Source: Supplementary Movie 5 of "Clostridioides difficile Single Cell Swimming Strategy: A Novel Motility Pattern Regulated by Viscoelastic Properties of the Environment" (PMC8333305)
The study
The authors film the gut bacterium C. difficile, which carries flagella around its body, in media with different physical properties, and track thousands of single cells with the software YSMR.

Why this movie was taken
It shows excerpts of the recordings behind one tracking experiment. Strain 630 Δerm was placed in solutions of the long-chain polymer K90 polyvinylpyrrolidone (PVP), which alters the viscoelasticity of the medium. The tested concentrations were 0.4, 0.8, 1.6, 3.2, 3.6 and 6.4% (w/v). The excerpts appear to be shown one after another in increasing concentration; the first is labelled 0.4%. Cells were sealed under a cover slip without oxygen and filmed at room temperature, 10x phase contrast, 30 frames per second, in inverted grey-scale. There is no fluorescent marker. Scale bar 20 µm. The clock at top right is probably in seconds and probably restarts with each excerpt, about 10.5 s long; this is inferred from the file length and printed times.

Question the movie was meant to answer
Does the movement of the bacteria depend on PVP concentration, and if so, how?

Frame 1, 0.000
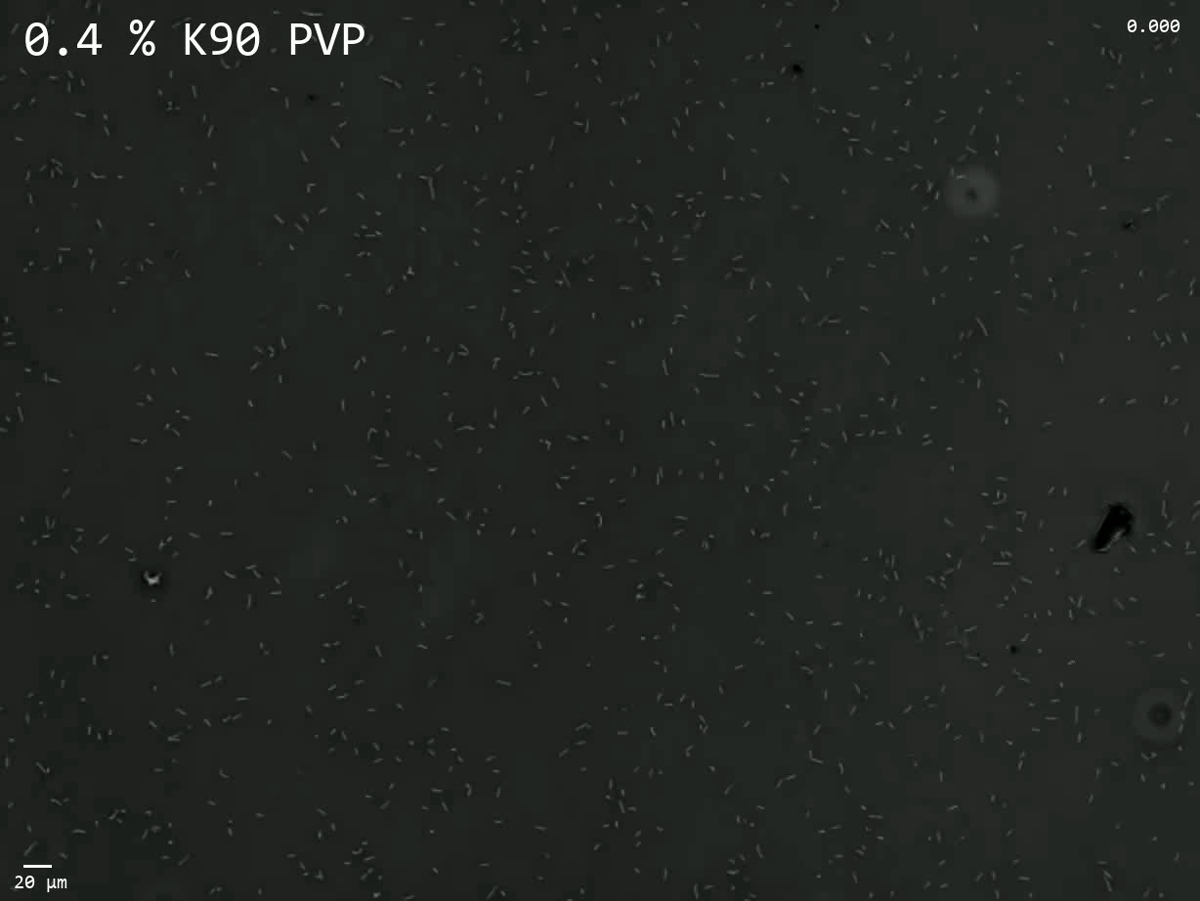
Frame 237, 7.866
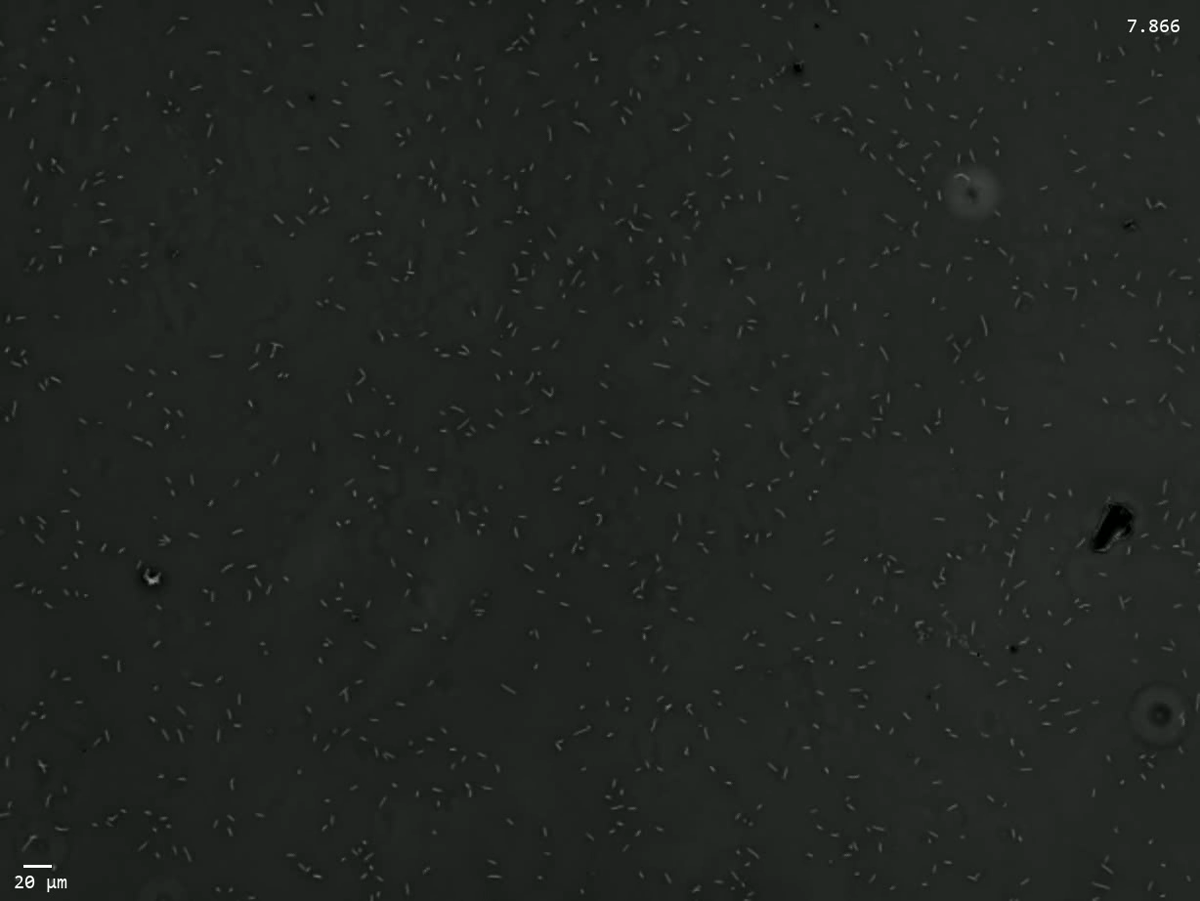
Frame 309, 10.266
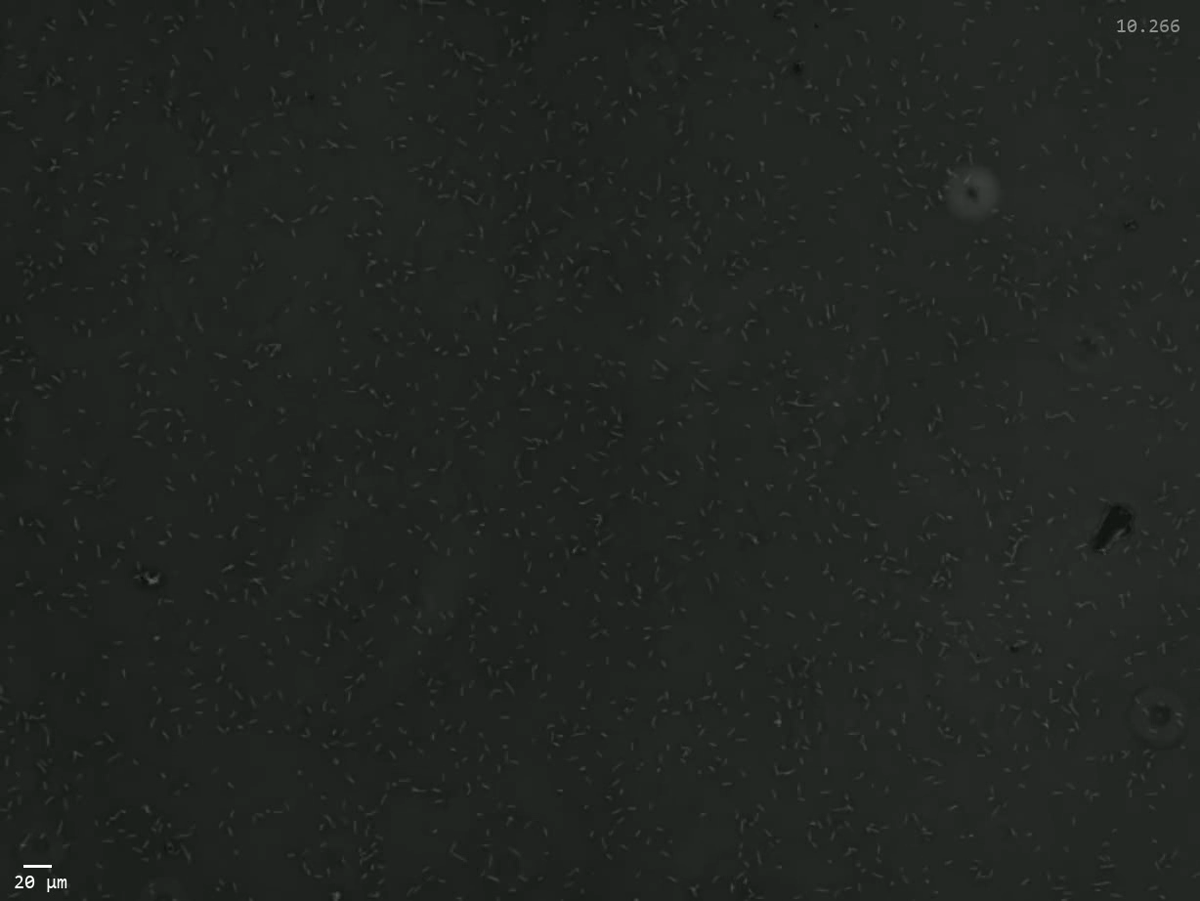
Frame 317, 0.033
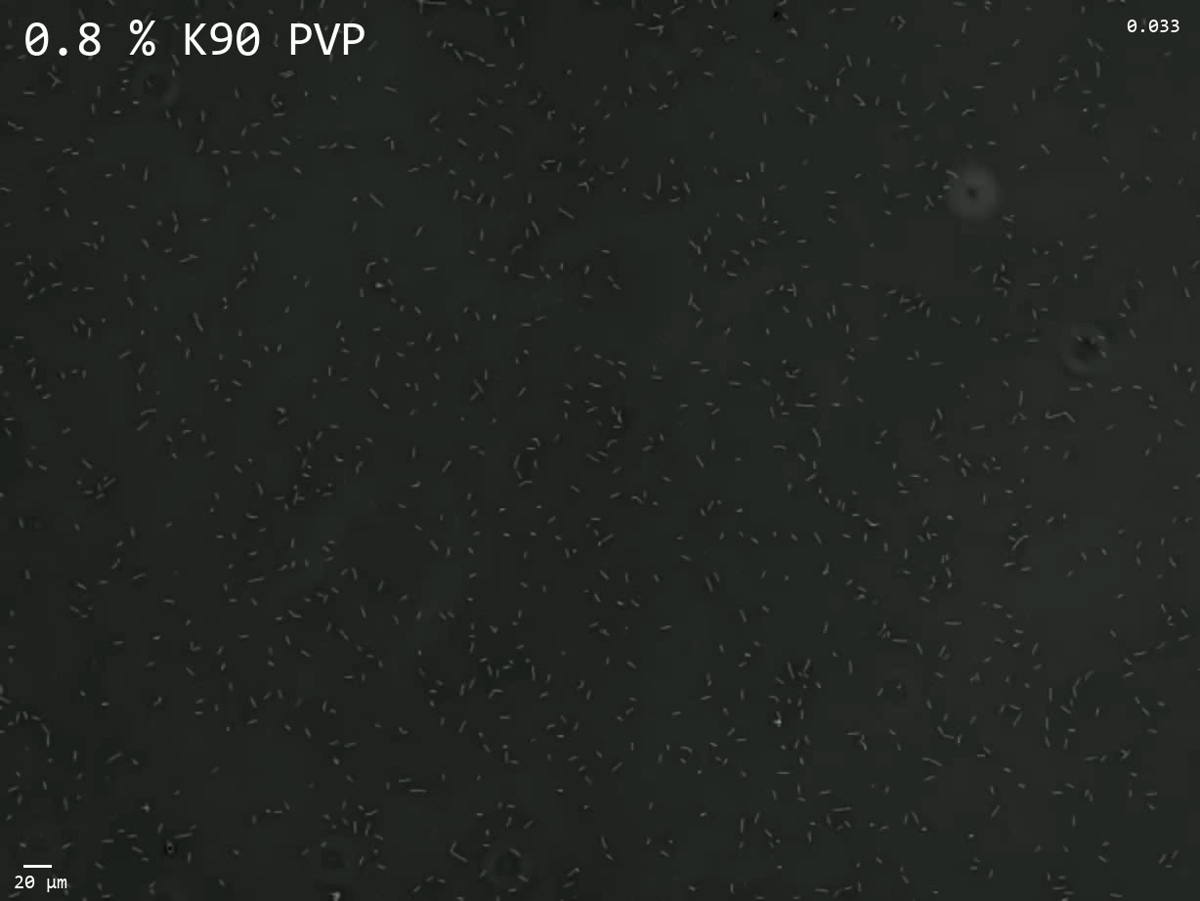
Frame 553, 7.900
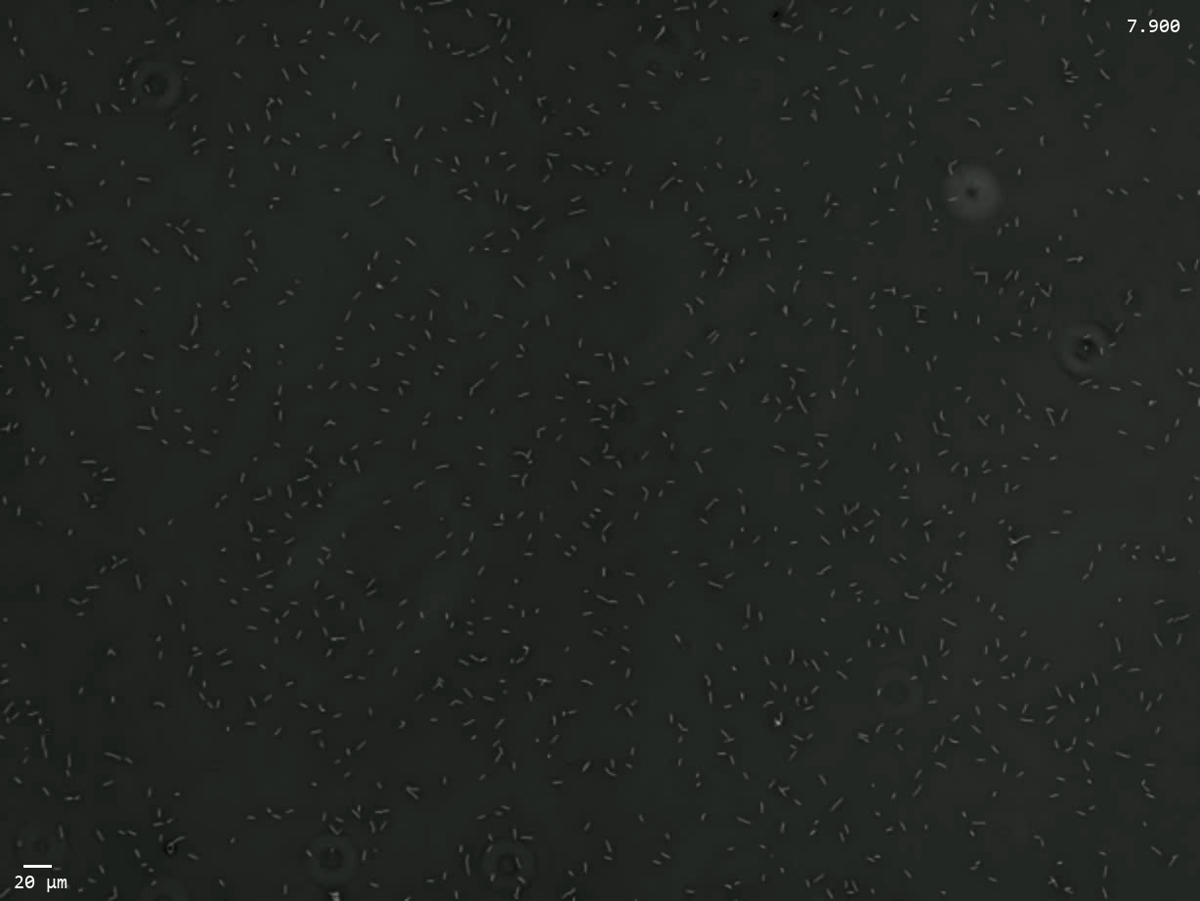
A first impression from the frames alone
Forward and backward strokes cancel too well for random switching, suggesting a clock-like reversal. Frames and notes: at 0.4%, strokes of about 2 µm every 0.3 s leave a typical cell only about 3 µm from its start after 8 s. At 0.8%, strokes of about 4 µm every 0.5 s leave it about 5 µm away. Inference: if each forward and backward stroke had an independent, memoryless duration, about 24 and 16 strokes would spread cells by roughly 10 and 16 µm rms along the axis (medians about two thirds of that). The observed net movement is clearly smaller at both doses, and would fit strict alternation with stroke lengths varying by only about a third. That points to an oscillator, such as filament groups taking turns at opposite poles, or to something that pulls each cell back to one site, rather than to Poisson-like motor switching. Body turning and nearest-neighbour matching could make net movement look too small.

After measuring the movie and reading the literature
Gut bacterium reverses with near-regular timing, not randomly
In thin polymer solutions (0.8-1.8%), about two thirds of the shuttling C. difficile cells that could be timed reverse more regularly than random switching would allow, which is largely why their forward and backward strokes nearly cancel.

C. difficile in dilute PVP shuttles back and forth and gets almost nowhere. The first reader argued that its strokes cancel too well for random switching. Where the frame interval allows a test (0.8-1.8%), tracking agrees. It does not allow one at 0.4%, where strokes last about 0.2 s against 0.133 s sampling.

What is seen. At 0.8% a mobile cell makes strokes of about 3.9 µm in 0.55 s and ends about 6 µm from its start after 8 s. Of 2,645 cells with five or more strokes in four movies, 1,770 (67%) were more regular than the 5% limit of a memoryless switcher passed through the same detector; 414 (16%) were as irregular as random switching. Median stroke-time variation is about 30%, against about 70% for the null. Reversal is almost absent early in a stroke and most likely near the usual stroke time; mean squared displacement is about six times below the null at 0.8%.

Controls. The rhythm recurs in both replicate movies and at 1.8%, appears in short tracks, and is absent at 3.2% and above. Shuffling each cell's own strokes reproduces its small net movement, so no tether is needed.

What is not shown. The cause. Neighbouring durations carry almost no extra memory, which favours a switch that restarts after each reversal over a free-running oscillator. Yet every second stroke is slightly alike, so forward and backward strokes may differ mildly. The hazard falls at long times and the rhythm damps quickly, against a strict clock. A stroke ended by distance is not excluded: at 1.6% duration varies less than length in all three sets, but not clearly at 0.8%. A small excess of phase order across the field is unexplained.

Context. The source paper describes the futile shuttling and fewer turnarounds with more polymer, but no interval distribution; Figure 4 and Supplementary Figures 5 and 6 exclude closely spaced turnarounds. Peaked, non-random reversal intervals with a refractory period are known in Vibrio alginolyticus, with an oscillating correlation function too (PMC4640873, opened). The behaviour is therefore a new case of a known kind. New, within three searches, are its presence in a bacterium with flagella all round and the lengthening of the interval with PVP, counted only in strain 630 Δerm. The full 30 frames per second recordings, over minutes, would settle 0.4% and separate timer from oscillator.

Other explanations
1. Memoryless switching: rejected for the population at 0.8-1.8%, less than 3%; not excluded for the 16% irregular cells or for 0.4%.

2. Tether: predicts an MSD plateau and less spread than shuffled strokes. Mean MSD grows from 6.6 to 38.8 µm² at 0.8%, and shuffled own strokes spread slightly less, not more (9.4 against 10.8 µm² at 2.1 s). About 3%. Median MSD at 1.6% is flatter, 15.8 to 20.7 µm², so a held subset is possible.

3. Matching error, drift, selection: short tracks (18-39 frames) show the same rhythm, -0.32 at 0.53 s; drift small. Less than 5% at 0.8-1.8%. Aliasing is a real objection at 0.4%.

4. Distance-limited stroke (polymer recoil, rewrapping): at 1.6% duration CV is below length CV in three of three sets (0.32/0.39, 0.29/0.35, 0.24/0.32), but at 0.8% equal or reversed (0.30/0.32, 0.32/0.29), and faster strokes are shorter in time (within-cell correlation -0.43, -0.58). Not excluded, about 25%.

5. Shared signal: phase coherence does not depend on distance, but global order exceeds chance (0.12-0.19 against 0.04). May be filter edges; unresolved, about 5%.

6. Cell length: rho 0.02-0.12 at resolvable doses. Unlikely.

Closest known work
Nearest, opened: PMC4640873 (Vibrio alginolyticus). Forward and backward intervals are strongly peaked at about 0.27 and 0.37 s, switching is non-Poissonian with a refractory period, an oscillating correlation function and an exponential tail. Same: peaked intervals, early suppression, oscillating correlation, weaker timing at long waits. Differs: one polar flagellum, flick reorientation, no polymer series. 
Opened: PMC8333305 (source): same cells and shuttling, no timing analysis. 
Opened by keyword, no match: PMC10098170 (C. difficile nutrients). 
Not opened, abstract openings only: PMC8440544 (viscous load inhibits motor switching); PMC12205082 (Pseudomonas putida in agar, exponential run times).
What is left as new: peaked reversal intervals in C. difficile, a cell flagellated all round, and their lengthening with PVP.

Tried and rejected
Memoryless null, tether (MSD, stroke shuffling), selection of long tracks, drift, cell length, neighbour synchrony. Not usable: 0.4% timing and no-PVP movie. First detection run timed out, replaced in a check. The per-cell autocorrelation dip is a weak test, since the memoryless null shows it in 17-31% of cells. Only cells with at least 5 strokes were counted, so slow cells are under-represented, especially at 1.6% (306 of 545 mobile in Video_5, 192 of 449 in Video_7).

